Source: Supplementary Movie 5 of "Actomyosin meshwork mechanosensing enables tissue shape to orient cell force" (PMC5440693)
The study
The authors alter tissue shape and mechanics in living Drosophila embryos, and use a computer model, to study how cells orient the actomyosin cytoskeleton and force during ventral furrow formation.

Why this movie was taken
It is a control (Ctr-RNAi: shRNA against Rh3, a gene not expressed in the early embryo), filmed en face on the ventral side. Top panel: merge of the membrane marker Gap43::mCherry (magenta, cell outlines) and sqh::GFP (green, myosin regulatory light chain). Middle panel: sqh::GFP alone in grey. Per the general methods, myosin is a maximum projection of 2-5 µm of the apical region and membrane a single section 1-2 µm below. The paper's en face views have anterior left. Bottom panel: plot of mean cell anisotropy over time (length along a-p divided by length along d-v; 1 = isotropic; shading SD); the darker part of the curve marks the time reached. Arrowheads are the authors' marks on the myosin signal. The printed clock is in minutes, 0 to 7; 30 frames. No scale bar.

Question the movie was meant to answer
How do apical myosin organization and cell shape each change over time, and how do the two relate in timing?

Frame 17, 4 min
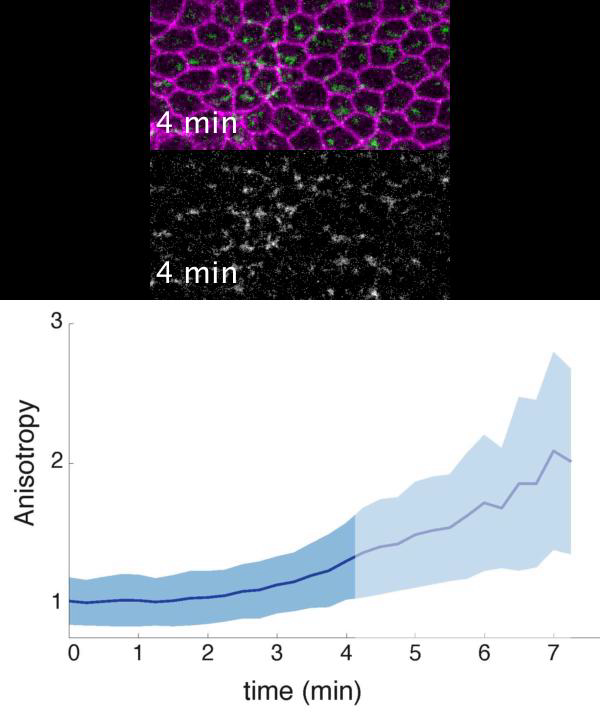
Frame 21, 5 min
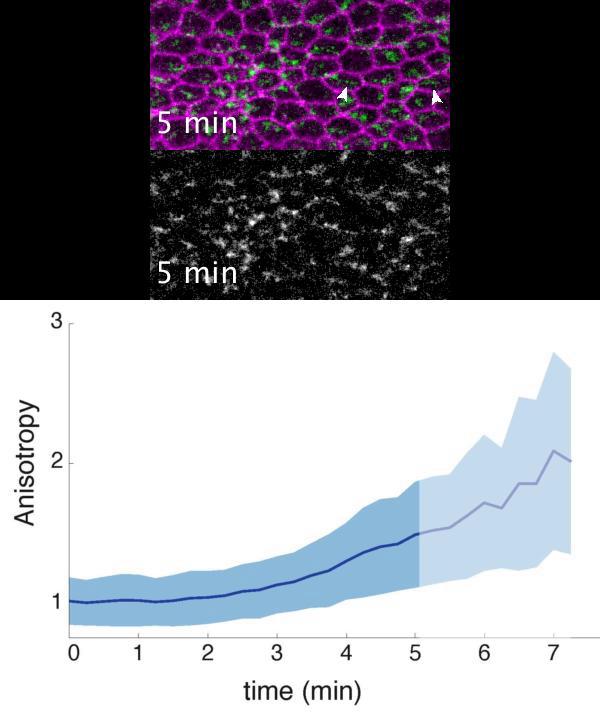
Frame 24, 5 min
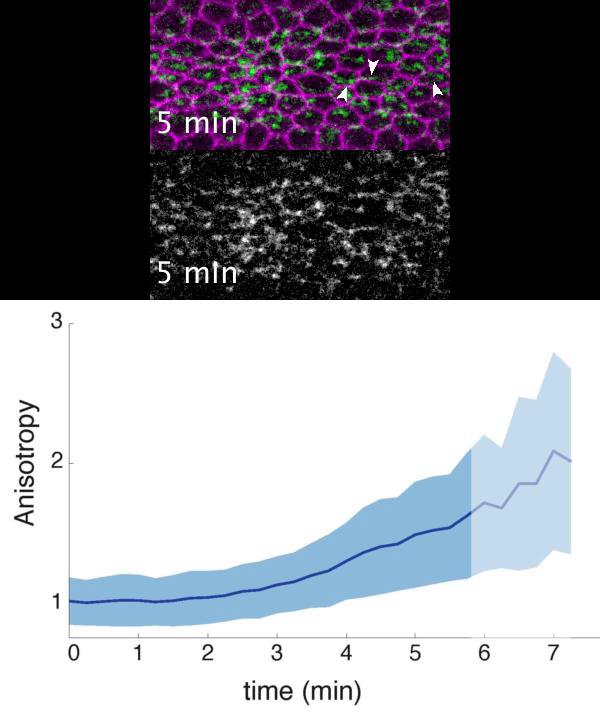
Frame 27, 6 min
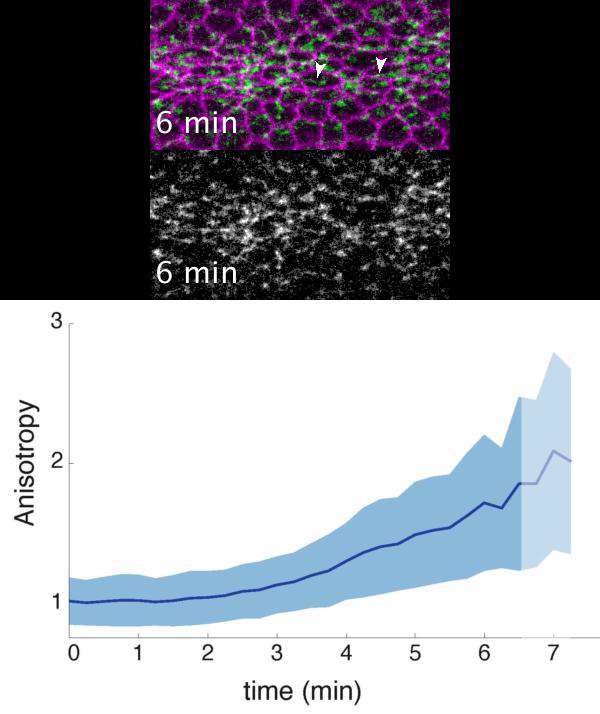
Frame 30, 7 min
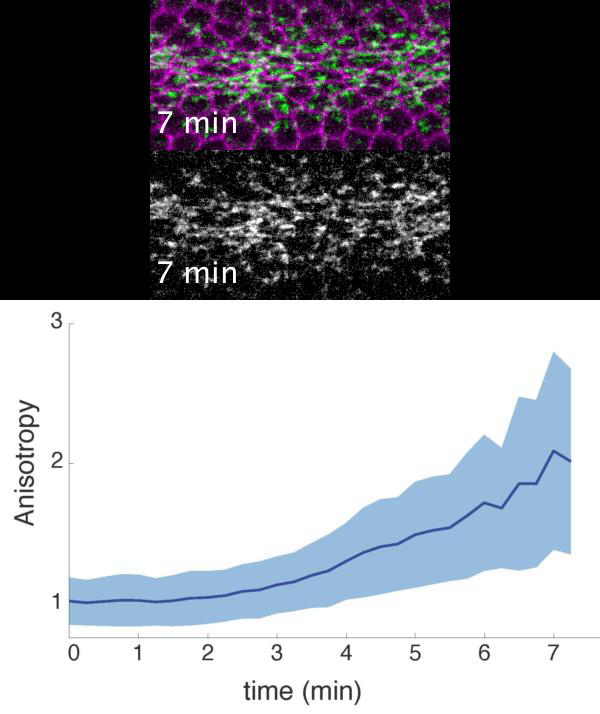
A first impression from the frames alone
The clearest a-p myosin strands border a late-recruiting, myosin-poor patch, not the most myosin-rich cells. Seen: from about 4.25 to 6.5 min, a conspicuous gap in sqh::GFP persists in the otherwise active midline band. The best-resolved strands, including the marked pair that joins around 5.5 min, run along its d-v edges, one curving around it. The densest myosin, further anterior, looks more like a patchy mesh. Inference: weakly contracting apices held between stronger ones along a-p may be stretched, and tension could line up the little myosin at their edges. Strand formation would then depend on local differences in contractility as well as whole-tissue geometry. Alternatives: strands are simply easier to see against a dark gap, or they are junctional.

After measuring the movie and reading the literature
Sharpest early myosin strands skirt slow, myosin-poor cells
In one fly embryo the cleanest lengthwise myosin strand ran beside one patch of myosin-poor cells in 7 of 7 frames, but across 27 tracked cells having little myosin did not predict strands at a cell's edges, so a causal link is not supported.

The reader's causal idea needs myosin-poor cells, as a class, to have clearer a-p strands at their edges. They do not: over 27 tracked cells, early myosin did not predict later a-p strand quality at d-v edges (rho 0.10, p=0.64), and the two dark cells ranked 16th and 18th. Force was never measured, and no second embryo could be tested cell by cell.

What is seen, in one embryo, is a real patch. Two large nearby midline cells hold about a third to two-thirds of the band's myosin from 2 to about 6.5 min. One seems to catch up by the last frame; the other does not. Both keep about 80% of their area while the median cell falls to 54%, but two of the five lowest-myosin cells shrink normally. A contrast-normalised line detector puts the best strand at the patch's d-v edges in 7 of 7 frames from 21 to 27, and 18 of 35 top-five strands lie there, against 0-5 for the zone moved clear of the patch. By absolute amplitude the patch leads in only 4 of 7 frames; the myosin-rich anterior leads in three. That anterior region is not less a-p ordered on average.

The marked strand is not a junctional cable: its distance from membranes is average, and it crosses the apices of thin neighbours, allowing for a depth offset. Visibility contributes: the identical strand pasted into myosin-rich places scores 0.03-0.15 lower than in poor ones.

A mesh-level test gives a weak residue. In frames 22-24 a-p strands beside dark holes exceed texture-matched surrogates 1.9-3.5 fold; frames 20, 25 and 26 are within about one SD, and 10 and 14 fall below. The d-v control also rises in frame 24. A second control embryo is modestly above surrogates in 4 of 4 frames; Spn27A-RNAi, whose myosin forms rings, is essentially at surrogate level. A mesh woven from a-p fibres has elongated bare gaps anyway, so this does not demand local contractility differences.

The paper reports the fibres and their timing; its Fig. 3a shows arrowed fibres beside dark elongated regions without comment. The authors argued in review that cells are not stretched but constrict less along a-p. The nearest paper opened, PMC8284804, reports constriction chains bypassing imposed weak zones.

Verdict: the strand-beside-patch observation holds for one patch; the mechanism is not supported. Most likely tissue-wide alignment is seen most cleanly beside a chance group of slow cells.

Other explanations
1. Weak apices locally concentrate a-p tension and align myosin (0.14). Required tests: per-cell association, which came out against it (27 cells); force and manipulation, not possible here. For: a-p length ratio above the median 0.87 in 5 of 5 lowest-early-myosin cells (1.17, 1.07, 1.03, 0.96, 0.99); strand clustering at one patch. Against or weak: early myosin vs a-p length change rho -0.37, p=0.052, vs d-v -0.34, p=0.07, vs area -0.28, p=0.14; only 3 of those 5 cells shrank little (area 0.80, 0.82, 0.84), the others 0.56 and 0.43 around the median 0.54. The strand lies in neighbours.
2. Visibility only (0.13). For: insertion loss 0.03-0.15; NCC vs darkest-flank brightness rho -0.20 to -0.34 in f19-26 (but about 0 in f27-28). Against: absolute amplitude leads at the gap in 4 of 7 frames.
3. Junctional cable (0.03). Against: membrane distance at band average, strand across apices; depth offset leaves doubt.
4. Display, focus or splice artefact (0.02). Against: at most 0.4% of pixels clipped, panels in register, no repeated frames; patch low over 10 or more frames.

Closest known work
Nearest: PMC8284804 (opened, passages). Ventral-furrow constriction chains, linked to a-p tensile stress, penetrate or circumvent zones of reduced contractility, in a model and in optogenetic embryos. Same: a-p structures skirting weak zones. Differs: units are constricted cells, weak zones are imposed, myosin strand clarity is not measured in passages read.
PMC4445457 (opened, passages): heterogeneous contraction pulses coordinated among neighbours; no fibre orientation beside weak cells in passages read.
PMC5440693 (source, opened): fibre orientation set by tissue-scale constraint.
PMC10602173, PMC3774731 (search openings only): myosin fluctuations model; vertex model.
Left as new: only the description that, in one unperturbed embryo, the sharpest strand skirts one natural myosin-poor patch.

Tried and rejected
Tile-level correlation of a-p index with local myosin: inconsistent sign, +0.42 (f20) to -0.49 (f26). Per-cell predictor: null; the edge measure may be noise-limited in dim cells, though the same line match ranks the visible strand first. First hole test gave small p values, including in Spn27A, because random centres are an unfair null; replaced by surrogates with a d-v control, which shrank it. That d-v control is not perfectly flat: f24 d-v excess is 0.068 vs 0.042 (about 2 SD), so part of the f24 excess is not a-p specific. Deepest-hole scores in s2 fell in dim image ends and were not used. Literature searches found nothing closer.

